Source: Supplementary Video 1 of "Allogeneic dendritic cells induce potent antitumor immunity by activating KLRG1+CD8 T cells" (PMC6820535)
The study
The authors immunize B6 mice with dendritic cells from another mouse strain (DBA/2), sort CD8 T cells from these mice according to whether they carry the surface marker KLRG1, and test how the sorted cells behave towards tumor cells in culture and in mice.

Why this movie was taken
It is one of a pair of live-imaging co-cultures. Here KLRG1+ CD8 T cells are cultured with B16 mouse melanoma cells expressing GFP (green); the companion movie uses KLRG1− CD8 T cells. The file was matched to this condition by caption and file order. Green marks the B16-GFP cells; no fluorescent label is described for the T cells, and the grey background appears to be a transmitted-light image. Single panel, spinning disk confocal, 60× oil lens; T cell to tumor cell ratio 5:1 in the figure legend (3:1 or 5:1 in the methods). The printed clock runs from 00:00 to 06:00, read as hours:minutes, over 37 frames (about 10 min apart). A scale bar is drawn but its length is not stated.

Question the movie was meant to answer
What happens to B16-GFP cells, and to their GFP signal and shape, during co-culture with KLRG1+ CD8 T cells?

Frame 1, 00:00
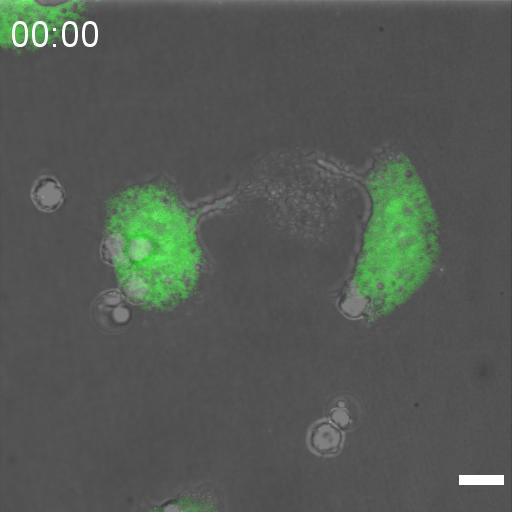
Cytotoxic CD8 T cells are meeting adherent melanoma cells, and the melanoma cells still look intact. A CD8 T cell normally scans a target's surface, and if its receptor recognises peptide on MHC class I it forms a synapse and delivers perforin and granzymes, or engages death receptors such as Fas. KLRG1 commonly marks antigen-experienced effector cells. These T cells were raised in B6 mice against DBA/2 dendritic cells, whereas B16 comes from B6, so the tumor lacks the foreign DBA/2 MHC. What they would recognise on it is therefore not obvious, and the film tests whether contact harms it anyway.

Cytosolic GFP reports on the target, since a cell whose membrane ruptures should lose it. Two B16 cells in full view are broad, spread and filled with GFP, excluded only from small dark spots that are probably vesicles or vacuoles. Thin processes run from both toward a granular, GFP-poor patch between them, perhaps a thin lamella or an unlabelled cell.

Several small round cells, presumably T cells, already touch or overlie the left melanoma cell, and one sits at the lower tip of the right one. Others lie free. One ballooned cell beside the left target may be dying. Contact is established, but no target damage is evident yet.

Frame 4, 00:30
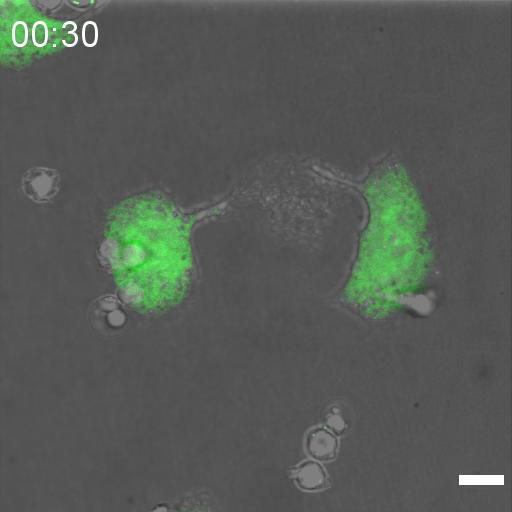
The T cells are now treating the two melanoma cells differently: one T cell crawls across its target while others stay docked. The round cell that began at the lower tip of the right melanoma cell, assuming it is the same one, moves over or under that end and reaches the opposite margin by 00:30. There it is stretched, with a narrow end still on the tumor cell, perhaps a trailing uropod. Covering only two to three of its own diameters in half an hour, it is probably scanning or loosely held. A stable killing synapse would normally halt it, though a brief hit between frames can't be excluded.

On the left melanoma cell, the attached cells barely move, consistent with lasting adhesion or synapses, but also with inactive cells. Both targets stay spread and keep their GFP, so their membranes are evidently not ruptured.

Two more melanoma cells, each cut off by the field's border, are moving. The one in the upper corner spreads further in, with rounded cells against it. The one at the lower edge, also touched by a round cell, draws back until little but a granular, GFP-poor fringe remains in view. Another rounded cell joins the free pair.

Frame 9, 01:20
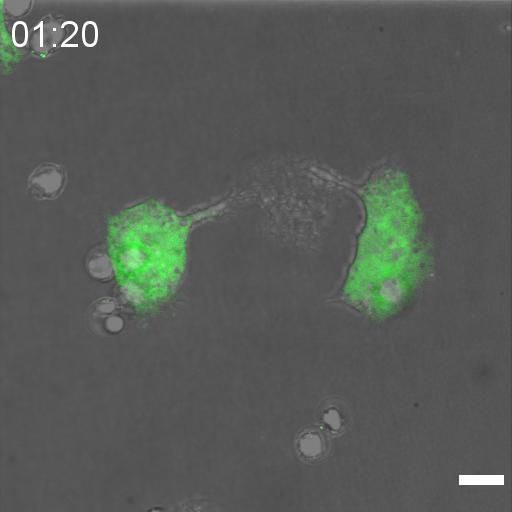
The T cell on the right melanoma cell is still searching rather than settling. From its stretched position at the margin, it goes back over or under the tumor cell, reaches the opposite tip by 00:50, then returns inward and stays near that end. Such repeated passes show adhesion and active motility, probably scanning without a lasting stop signal, though they don't exclude brief hits.

On the left melanoma cell, the T cell at the margin rounds up and slides outward but keeps touching, while the other two stay put. The target draws in slightly and its outline becomes more angular, with fine fringes at its lower edge. It is probably retracting between remaining adhesions, which could be early stress or ordinary B16 shape change. Both targets retain GFP, so neither has lysed.

The corner melanoma cell withdraws largely out of view beside round cells, by migration or contraction. Bright specks in the GFP channel on one neighbour might be acquired tumor material, but autofluorescence is possible.

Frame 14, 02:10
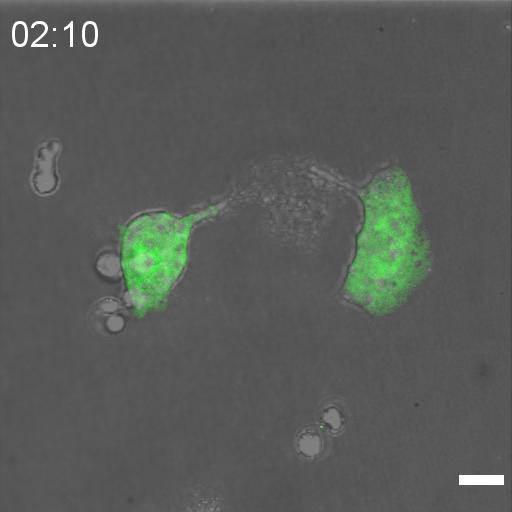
The left melanoma cell is losing spread area, down by about a fifth since 01:20, while its membrane still holds GFP. Its upper margin pulls into a smooth arc by 01:50, leaving a small GFP-filled tag, probably a lingering adhesion, and its lower end narrows. GFP now also fills the base of the process. This looks like actomyosin contraction with loss of adhesion, perhaps with some thickening, and could be early injury or ordinary reshaping. The T cell at its flank follows the retreating edge inward, so it is truly attached, though this doesn't show it is killing.

On the right melanoma cell, the roaming T cell reaches the margin, moves slightly back, then disappears between 01:50 and 02:00, probably by detaching or leaving focus. Its target stays spread and GFP-filled, so this long encounter has caused no visible lysis so far.

The free T cell repeatedly extends and withdraws lobes without approaching a target, so it is active but not homing. The corner melanoma cell has left the field by 01:40. The specks stay with the round cell that had touched it as that cell elongates away, so they are in or on the round cell; acquired tumor material and autofluorescence both remain possible.

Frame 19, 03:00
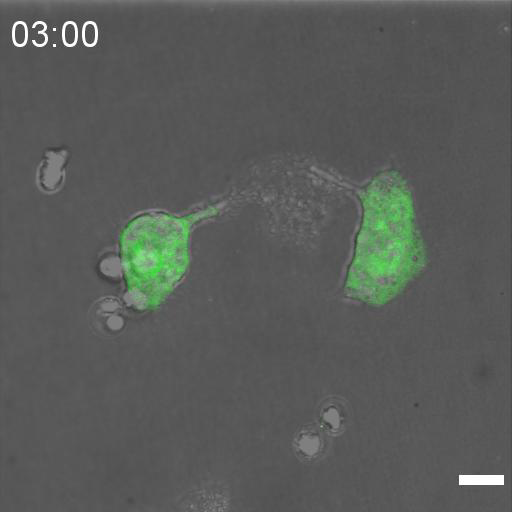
The left melanoma cell has nearly stopped contracting, while the right one now steadily gives up spread area; both keep their GFP, so neither membrane has ruptured. On the left cell, spread area falls by only about 4% from 02:10. The small GFP-filled tag merges into the body by about 02:40, which fits release of that last adhesion, and the lower end draws in, leaving more of the docked T cell there uncovered. The process toward its neighbour still holds, so the cell remains anchored on that side. The flank T cell stays pressed against the target, a lasting contact compatible with a synapse but not proof of killing.

The right melanoma cell pulls in its lower and outer margins, losing about a tenth of its area and becoming more angular, although no T cell is visibly attached. That could be a delayed effect of the earlier encounter, but ordinary reshaping or culture and light stress fit equally well.

The free T cell keeps throwing out lobes without making headway, so it is motile but poorly anchored. The ballooned cell stays inert, supporting the idea that it is dying or dead.

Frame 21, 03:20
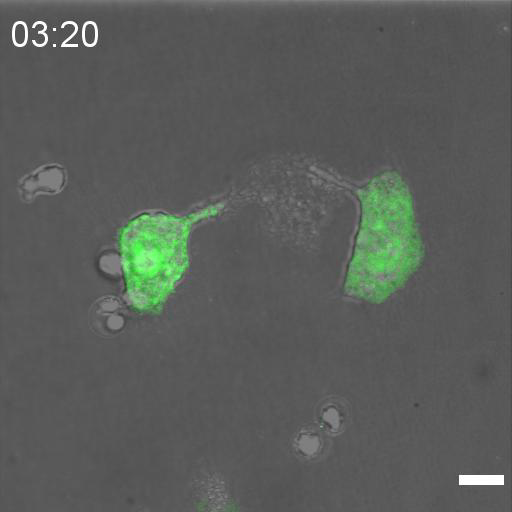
The left melanoma cell changes internally between 03:10 and 03:20: its GFP signal rises by about 40% through the body and more than doubles in the process, while its neighbour does not brighten. A general rise in illumination is therefore unlikely. Extra GFP synthesis would hardly appear within ten minutes, so the cell has probably thickened, lifted or begun to swell, putting more cytoplasm in the focal plane and pushing some into the process. A change in GFP brightness itself is not excluded. The retained signal argues against membrane rupture.

Its upper margin loses its smooth arc and becomes slightly scalloped, with a thin GFP-poor rim outside the bright cytoplasm. That suggests local cortical contraction or small blebs, possibly early injury, but healthy melanoma cells also do this. Its lower end spreads again by a small amount, and GFP now overlaps more of the docked T cell, so contraction is not uniform. The flank T cell stays attached.

The right cell blunts its outer corner and draws in slightly. The free T cell rounds up, then extends away from the target, still without homing. GFP shows behind the granular fringe at the lower edge, probably the melanoma cell that was there at the start spreading back into view.

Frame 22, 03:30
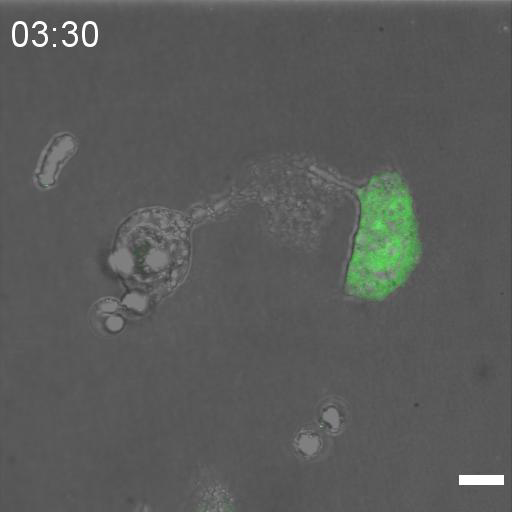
The left melanoma cell lyses between 03:20 and 03:30: its plasma membrane has almost certainly become leaky enough for GFP to escape. Only a faint trace remains near the nucleus, and the process toward its neighbour empties too and looks beaded, as expected for continuous cytoplasm. The neighbour keeps its GFP, which argues against bleaching or an illumination fault.

What remains is a swollen, smooth-edged ghost with a visible nucleus and granular contents, more like lytic death than fragmentation into apoptotic bodies. All three round cells that have been on this target since the start are still there: the flank cell, now shifted inward over the margin, the lower one, and the one overlying the body beside the nucleus. This target therefore had three lasting contacts before it died. Perforin and granzymes, perhaps with gasdermin pores, could explain the death, but the film cannot identify the mechanism or prove which cell killed, if any did. The earlier contraction, brightening and scalloping now look more like injury than ordinary reshaping.

The right cell narrows very slightly but keeps its GFP level and stays intact. The free T cell elongates without approaching.

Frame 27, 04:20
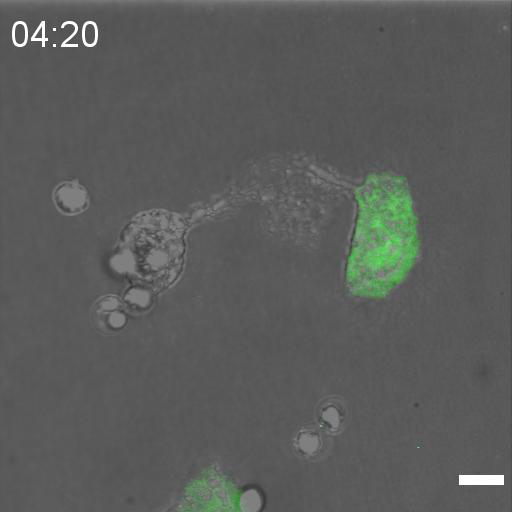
The left melanoma cell is now an inert corpse. Its last trace of GFP is gone by 03:40, as expected when remaining cytosol drains through a membrane that never reseals. Over the same ten minutes its nuclear outline blurs into coarse granules, probably from collapse of the nucleus and organelles, and the ghost then shrinks only slightly. It does not break into apoptotic bodies, and its process stays anchored.

All three round cells remain on it for at least 50 minutes after lysis. Cytotoxic T cells normally detach from a dying target before serving the next one (PMC5059872), so these may be stuck, slow to release or inactive; attachment alone is therefore poor evidence of killing.

The free T cell alternates between stretched and round, then stays mostly round with small protrusions. It has shifted about one diameter nearer the corpse, too little to show homing.

The right cell keeps its GFP and shape. A GFP-filled melanoma cell, probably the one seen at the lower edge at the start, advances into view from 04:00 with a round cell touching it, its membrane still intact.

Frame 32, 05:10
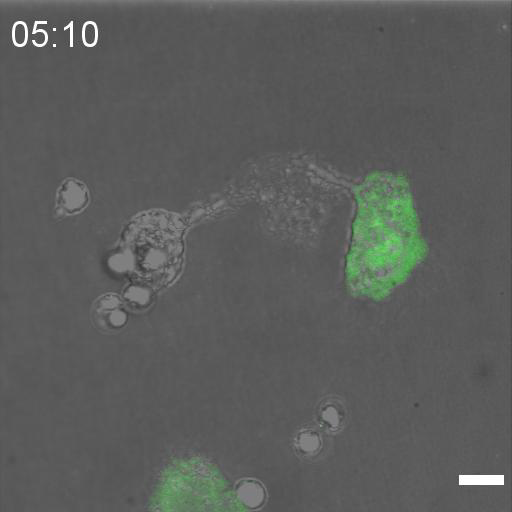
The two surviving melanoma cells are behaving like living, migratory cells while the corpse stays inert. The right cell pushes its outer margin into a broadening GFP-filled corner from 04:30 onward, gaining nearly a tenth in area, probably by actin-driven protrusion with new adhesions. This renewed spreading weakens the idea that its earlier contraction was delayed injury from the roaming T cell.

The lower melanoma cell advances further into view behind a granular, GFP-poor front, probably a thin lamella. By 05:10 that front has rounded and GFP-containing cytoplasm has filled more of it. The T cell at its flank stretches out between 04:30 and 04:50, then rounds up again while still touching. It is therefore active, but more than an hour of visible contact has not ruptured this target.

The T cells on the corpse barely move, now about 100 minutes after lysis, so they still look stuck or inactive. The free T cell keeps redirecting its protrusions without travelling. Visible death in this field thus remains limited to one target.

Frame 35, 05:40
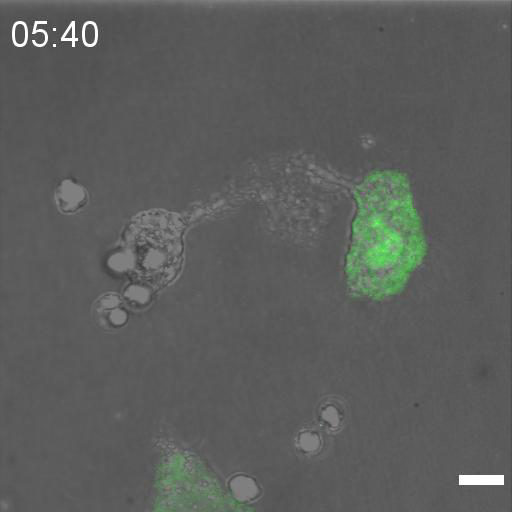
The lower melanoma cell is still remodelling its front, which argues that it remains alive despite continued T cell contact. Its rounded leading end sends out a granular, GFP-poor fringe by 05:20, then narrows to a point by 05:40, with GFP-filled cytoplasm lagging behind the tip. This is probably a thin lamella extending while the flanks retract. Its GFP looks somewhat weaker, which would fit a flatter cell; it is nothing like the abrupt loss at lysis. The flank T cell becomes angular and shifts slightly inward with the narrowing margin, so it is active and adherent without having ruptured this target.

The right melanoma cell blunts its outer corner again and its central GFP brightens modestly, probably because it thickens there. The left cell also brightened before lysing, but this cell stays broadly spread, so the sign is ambiguous.

The corpse and its attached T cells are essentially unchanged. The free T cell redirects its protrusions, elongates and becomes compact again, still without homing.

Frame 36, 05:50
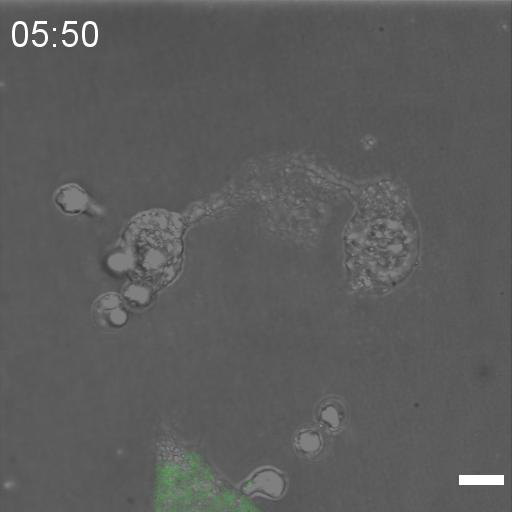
The right melanoma cell lyses between 05:40 and 05:50. All its visible GFP disappears within one interval, while the lower melanoma cell keeps its GFP, so a fault in illumination or detection is unlikely. Its plasma membrane has most likely become permeable, leaving a smooth-edged, rounded ghost with a coarse, clumped nuclear region and no apoptotic fragmentation, much like the first death. Its renewed spreading did not mean it was safe. The brightening just before this lysis was slight and only restored the level of about an hour earlier, unlike the first cell's sharp rise, so it is a weak warning sign at best.

No T cell is visible on this target, and the roaming one vanished almost four hours ago. In B16 cells carrying a model antigen, damage from one perforin hit decays with a half-life near one hour, and death usually follows the last hit within one to two hours (PMC8410835). A delayed effect of that contact is therefore possible but unlikely; soluble factors, an unseen T cell or light and culture stress remain open.

The T cell at the lower target becomes pear-shaped, its body moving outward while a narrow end stays attached, perhaps a uropod. The free T cell extends a slender process toward the first corpse.

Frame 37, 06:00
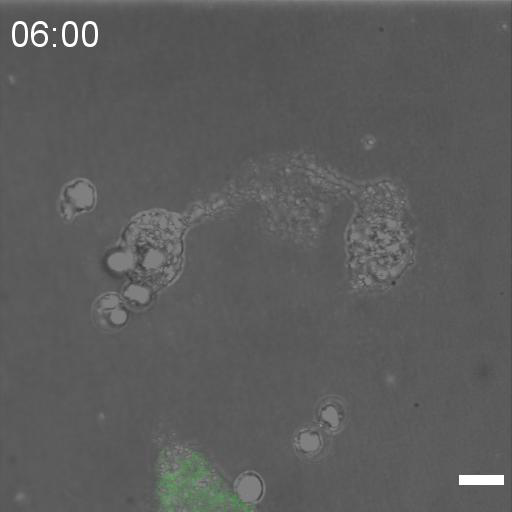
The right melanoma cell is collapsing after lysis, repeating what the first corpse did. Within ten minutes its smooth, swollen outline shrinks inward and turns ragged, and its clumped nuclear region blurs into coarse granules, probably as nucleus and organelles break down behind a membrane that no longer holds osmotic balance. Its GFP does not return, so the loss was not a passing focus change.

The lower melanoma cell keeps its GFP, though patchily, and its pointed front blunts, so it is still intact. Its T cell rounds up and settles back against the margin, so the pear shape was not the start of detachment. The free T cell withdraws its process from the corpse and puts out a lobe elsewhere, again without homing.

By six hours, two of the three followed targets have lysed: one under lasting T cell contact, one with none visible. In the companion KLRG1− film no followed melanoma cell lyses over the same six hours, although T cells stay on them and one divides. The contrast fits KLRG1+ T cell killing, but one field of each and no T-cell-free control cannot prove it.

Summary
CD8 T cells can kill by delivering perforin and granzymes or by engaging death receptors. Cytosolic GFP reports a late consequence, since a melanoma cell that loses membrane integrity loses GFP. At 00:00, two fully visible B16 cells are spread and GFP-filled. Three round cells, presumably T cells, lie on or against the left one and stay there throughout; one touches the right. The right cell's partner roams until about 01:50, then vanishes. The left target contracts from about 00:30, losing roughly a third of its area by 02:30, brightens sharply by 03:20 and loses nearly all GFP by 03:30, leaving a ghost with T cells attached. The right target contracts until about 03:40, respreads, then loses GFP between 05:40 and 05:50 and collapses by 06:00, without a visible T cell. A lower target, probably the cell seen at that edge at the start, is touched by a round cell and remains GFP-positive though dimmer. A corner melanoma cell leaves the field by 01:40, fate unknown. Two abrupt lytic deaths followed slow shape changes; their cause is unproven.

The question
Two of three followed B16-GFP cells die during co-culture with KLRG1+ CD8 T cells. Each contracts, loses its GFP within one ten-minute interval while another melanoma cell stays fluorescent, and becomes a granular ghost without apoptotic fragmentation (03:20–03:40 and 05:40–06:00). The third keeps its GFP and changes shape to the end. In the companion KLRG1− film, two B16 cells carry several T cells each, one divides near 01:10, and all three resulting cells keep their GFP for six hours, dimming only gradually. The pair therefore answers clearly what happens to these cells' GFP and shape, and the contrast fits killing by the KLRG1+ subset; it also makes light and culture stress less likely if imaging was the same. It does not settle cause. One death follows lasting contact by three cells; the other comes almost four hours after its visible contact ended. There is no T-cell-free control, and each condition has one field with a few targets.

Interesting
1. The first target's GFP rises about 40% in the ten minutes before lysis, and more than doubles in its process. Thickening, swelling or a change in GFP itself could explain this, perhaps through perforin damage or gasdermin pores. The second target brightens only slightly, so this is not a dependable warning sign. Imaging volume, propidium iodide and a caspase-3 reporter together, with perforin-deficient T cells or, if B16 expresses it, gasdermin E-deficient B16 cells, would test the mechanism.

2. Three round cells stay on the first corpse for two and a half hours, whereas cytotoxic T cells normally detach before killing again (PMC5059872). Whether these are stuck, inactive or failing to end a synapse is not clear. KLRG1− T cells also stay on their targets for hours without lysis, so long attachment alone does not mark a killer. T cell calcium, viability and surface LAMP1 imaging would distinguish these.

3. The second target dies without visible contact. In antigen-bearing B16 cells, damage from one perforin hit decays with a half-life near one hour (PMC8410835), so a hit from the roaming cell is an unlikely cause. Soluble factors, an unseen T cell or local stress could explain it; both dead cells have processes reaching the same granular patch, but a link through it is speculative. Transwell cultures, TNF or Fas ligand blockade, T-cell-free imaging and a membrane dye would help.

